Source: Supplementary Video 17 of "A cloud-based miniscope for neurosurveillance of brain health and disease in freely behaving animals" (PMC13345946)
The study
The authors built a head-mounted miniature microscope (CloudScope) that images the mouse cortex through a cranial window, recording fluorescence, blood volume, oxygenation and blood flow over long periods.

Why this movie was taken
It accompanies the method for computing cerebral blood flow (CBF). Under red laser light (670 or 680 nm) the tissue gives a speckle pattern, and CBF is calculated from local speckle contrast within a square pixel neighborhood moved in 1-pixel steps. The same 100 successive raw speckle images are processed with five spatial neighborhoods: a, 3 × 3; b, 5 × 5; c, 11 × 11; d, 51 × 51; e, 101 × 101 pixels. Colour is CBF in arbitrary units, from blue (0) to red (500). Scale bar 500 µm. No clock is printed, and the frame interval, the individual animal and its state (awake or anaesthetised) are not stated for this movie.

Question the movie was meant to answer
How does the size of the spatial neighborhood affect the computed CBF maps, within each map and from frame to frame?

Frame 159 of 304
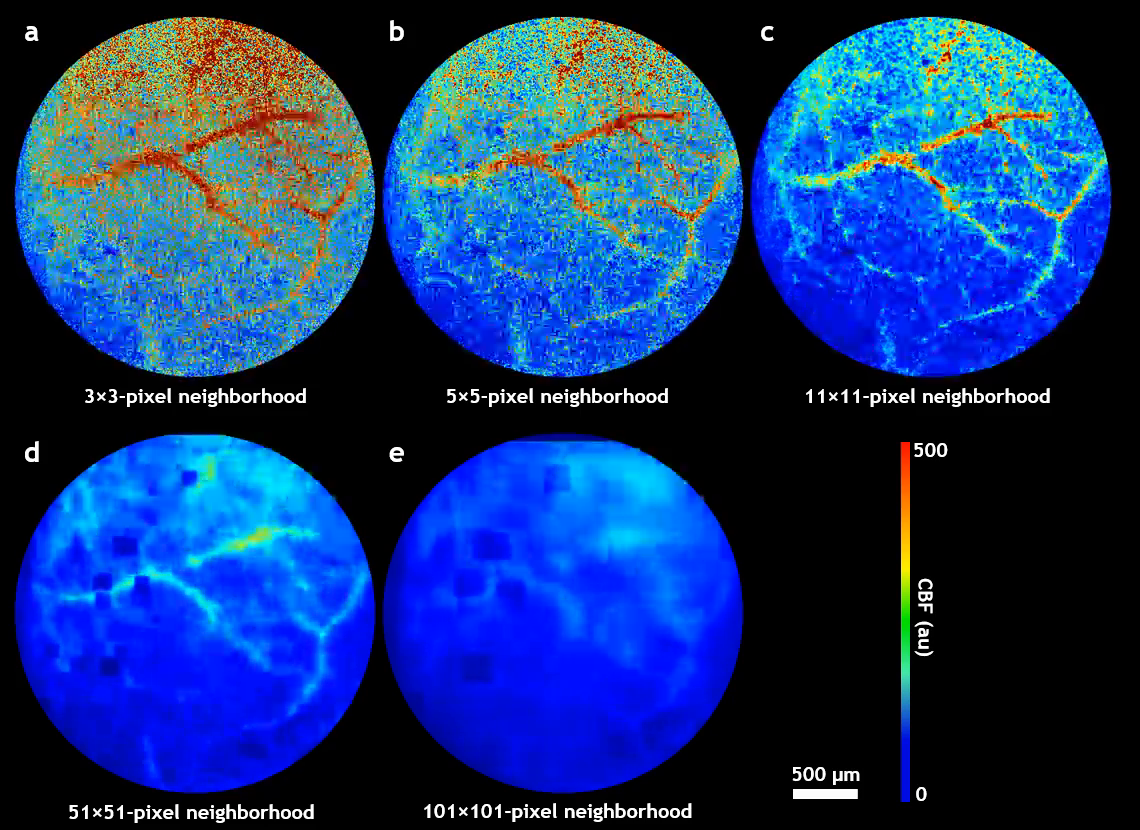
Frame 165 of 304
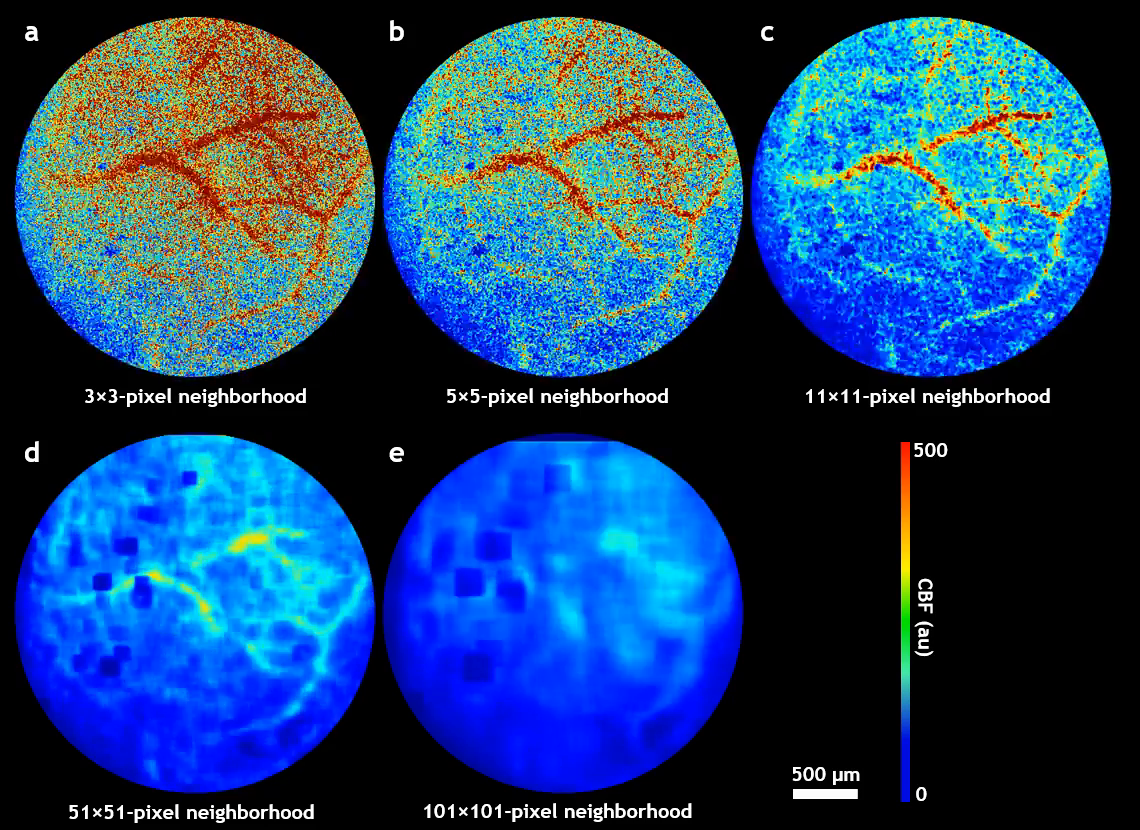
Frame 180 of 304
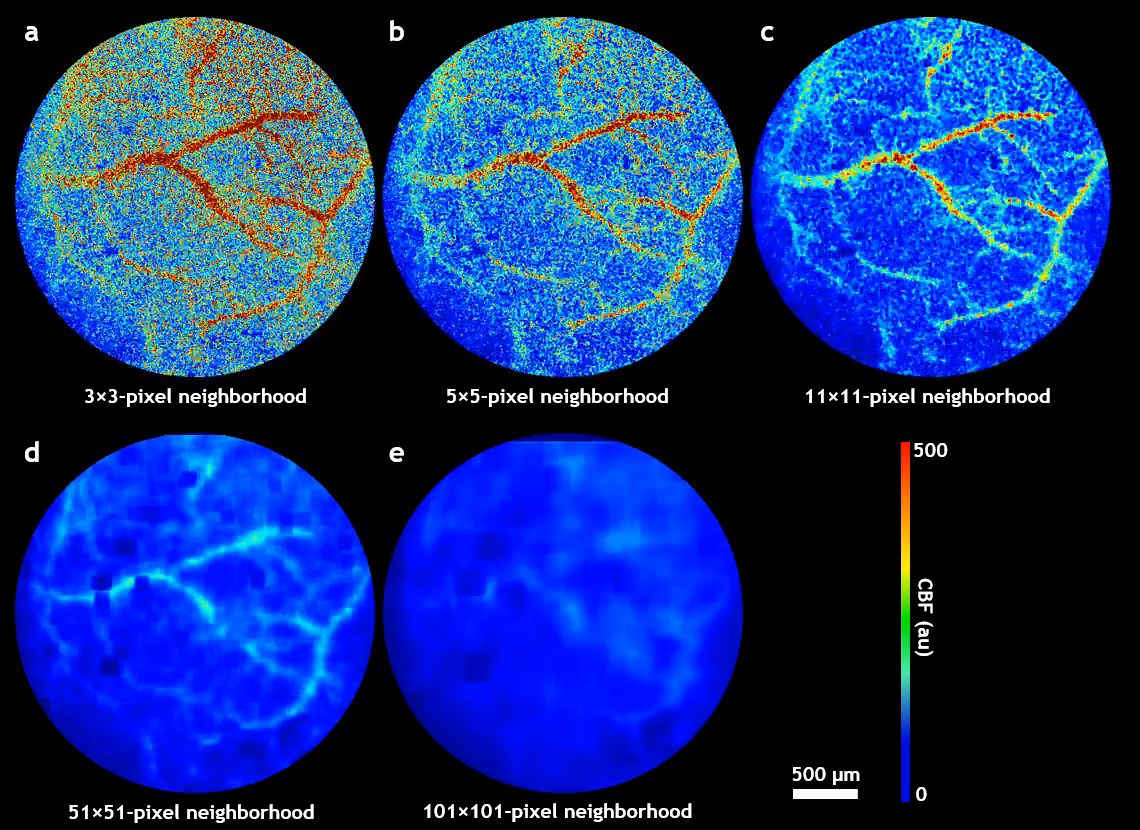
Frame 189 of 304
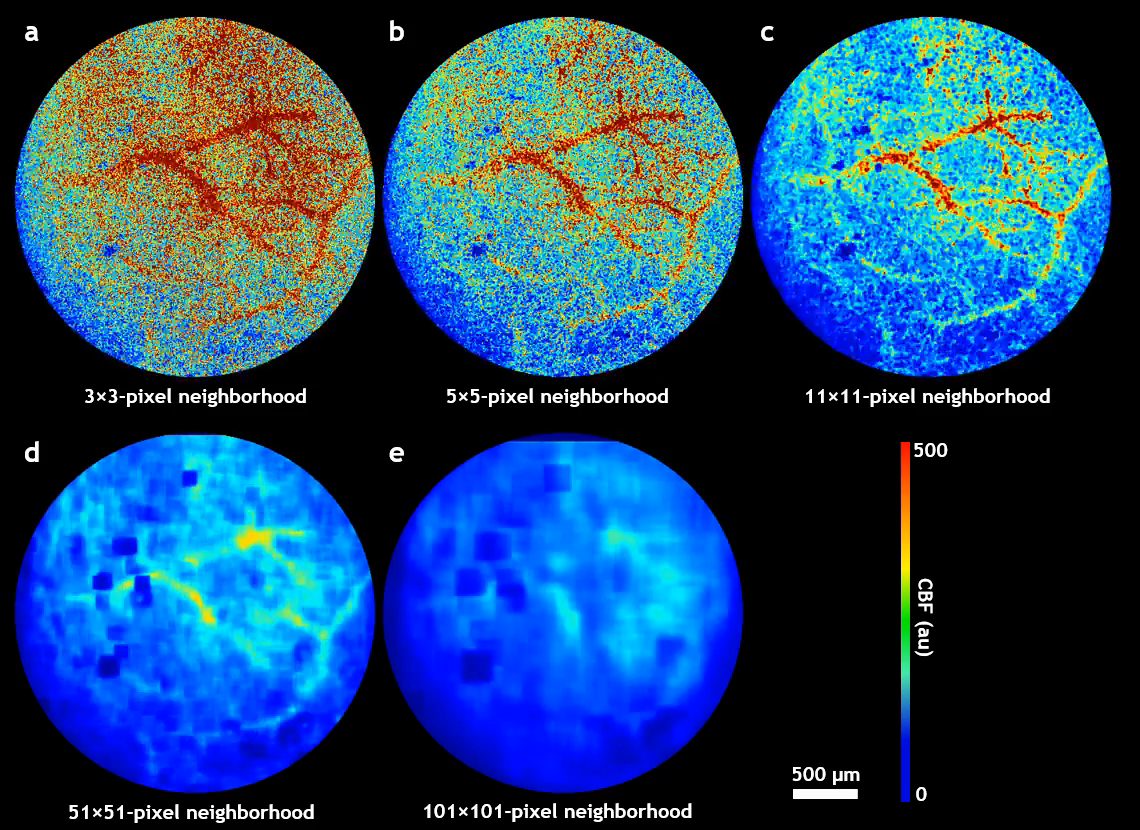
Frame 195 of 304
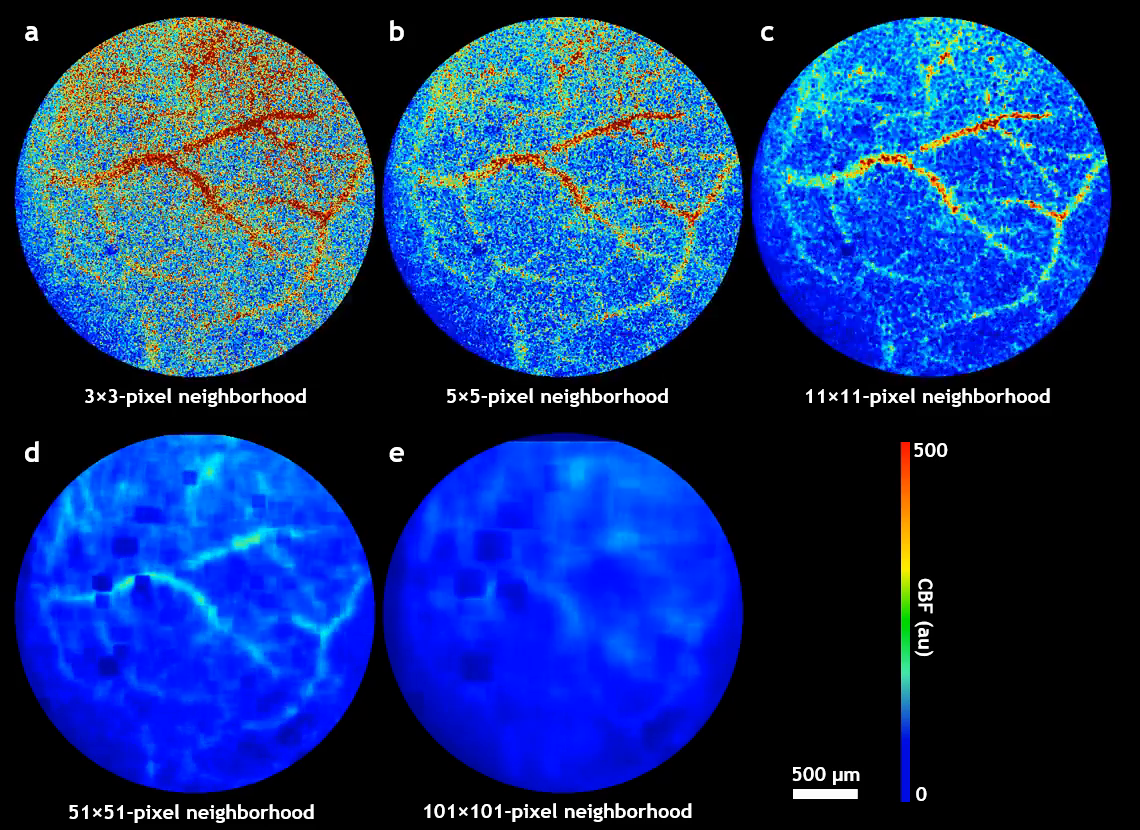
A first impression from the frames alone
Flow swings fall into horizontal bands, so each raw image may contain a short time trace of one whole-window event. Seen: tissue on both sides of a level changes together while upper and lower tissue often move in opposite directions. Upper tissue is high over a low lower half at 159 and 234-235. Central and lower tissue are high at 226 and 238. A near-horizontal edge crosses the lower cortex at 262. The pial tree ignores these borders: one vein's forks follow their level rather than each other. Inference: sequential row exposure during a heartbeat or brain movement would do this. If so, image height encodes sub-frame time and could be used to recover a waveform faster than the frame rate. Spatial maps from single images would then mix time with anatomy. The exposure scheme is not stated.

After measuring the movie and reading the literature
Blood-flow maps carry bands along camera rows
In one mouse's 100 blood-flow maps, swings in apparent flow line up with the image rows, probably because the miniature camera exposes rows one after another, so top-to-bottom differences within one map may partly record time rather than place.

What could not be tested comes first: the shutter mode, the line time, a rotated sensor and an ECG are not in the material searched. The bands are seen; their cause is inferred.

Blood flow in this miniscope is inferred from how much a laser speckle pattern blurs during one exposure. If all rows are exposed together, a map is a snapshot. If rows are exposed in turn, anything changing faster than the readout is drawn down the image as bands.

The movie fits the second case. In 91 of its 100 distinct images rows differ more than columns. Departures from the average map are best described by bands within 3 degrees of horizontal (0.37 of variance, against 0.07 vertical), also after removing any simple tilt. Tissue far apart on one level stays correlated at 0.7-0.8; at the same distance above or below, this falls to about 0.15. The first reader's frames are right in sign. Two statements are weaker: top and bottom are nearly independent, not opposed (r = +0.22; opposite in 38 of 100), and vessel pixels follow their level only slightly.

Other recordings are mixed. Before seizures the same axis appears in 4 of 7 CBF runs (M2 and M3, 2 of 4 animals), but not in M1 or M4, and over whole runs in only 2 of 7. HbT shows the opposite preference in all 7. In the 24-h movie the CBF row preference disappears once a plane is removed; brightness shows none. I therefore claim row bands for this M3 movie, with partial repetition in M2 and M3, not for the instrument in general.

The paper names an OV5647, which I know, but did not confirm in a document, to be a rolling-shutter chip. That makes sequential exposure the likeliest reason, about 0.85. What changes so fast is open. Near-symmetric swings unrelated to image displacement lean toward a continuing rhythm such as the heartbeat. Against this, no rhythm was found, and vessel swings do not separate flow from movement or laser effects. Exposure of 20-50 ms also smooths the trace over a time similar to the assumed readout, limiting waveform recovery.

The source material searched does not mention bands; its neighborhood figure shows single maps and contrast curves. Rows encoding sub-frame time is known in camera work; I found no report of it in speckle flow maps. The practical point is modest: top-to-bottom differences in a single map may partly reflect time. Averaging many images should remove them, and turning the sensor 90 degrees would test the cause.

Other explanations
1. Rolling exposure of brain or head movement not tied to the pulse: about 0.4 as the fast source. For: movement lowers speckle contrast (PMC10112282); mice move freely; vessels' absolute swing is only about 1.6 times tissue's though mean CBF is 2.2 times in panel c (1.6 against 1.7 in panel d), and row values scatter from 0.9 to 2.7. Panel c leans toward additive change, panel d toward proportional, so this does not decide. Against: symmetric swings and no relation to displacement, but movement within one exposure, or blur too small to shift the image, is not excluded.

2. Laser coherence or drive fluctuation during readout: about 0.07. It would also band the contrast and not the brightness. Panel d's near-proportional vessel swing does not exclude it.

3. Lamp flicker or laser brightness: under 0.03. No row preference in 680 nm brightness (another recording); no short repeating period in row correlation.

4. Real cortical gradient or travelling flow pattern, with no shutter effect: about 0.1. For: M1 and M4 lack the bands, the first component is tilted and Video 6's preference is only a gradient. Against: row-locked curved profiles after plane removal in this movie and a common axis in M2 and M3.

5. Compression or colour display: under 0.02. Settled frames and three neighborhood sizes agree. The sharp texture border in frame 159 is partly compression; the underlying difference survives.

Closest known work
Nearest opened: PMC7348962, a Raspberry Pi camera V2 (IMX219) in rolling-shutter mode that reads light switching as stripes within one frame. Same: rows encode sub-frame time. Differs: LED brightness, another sensor, no speckle or tissue. What is left as new is only that such row bands appear in speckle blood-flow maps from this miniscope.

PMC10112282 (opened): movement lowers speckle contrast in handheld imaging. Same: motion as false flow. Differs: the passages returned say nothing on row-by-row exposure.

PMC6327063 (opened): the group's 2019 miniscope, NanEYE GS sensor; passages returned do not mention bands.

PMC11126420 (opened): camera guide for speckle contrast; no match for 'shutter'.

PMC10347156 (not opened; abstract opening): vibration recovered from row-by-row imaging. Same idea; image displacement, not speckle contrast.

PMC9854800 (not opened; abstract opening): speckle pulse waves in the finger at 100 fps.

Three searches aimed at rolling shutter with speckle contrast found no report of this banding, within open PubMed Central only.

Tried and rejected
A triangle (pure exposure overlap) and a cosine (single rhythm) fitted the fall of row correlation worse than a smooth Gaussian (rms 0.022, 0.029, 0.009), so no period is claimed. One sinusoid period fitted to all rows gave a broad flat optimum from about 400 display rows upward, so no heart rate can be read. Linking successive images into one trace failed: bottom-to-top correlations at lags 1-7 lay between -0.19 and 0.08. Image displacement and shear do not predict the bands. Vessel versus tissue scaling did not separate flow, motion and laser effects. Whole seizure runs in Videos 9 and 10 show row preference in only 2 of 7; the pre-seizure split (4 of 7) was computed in the same run without correction for multiple tests.

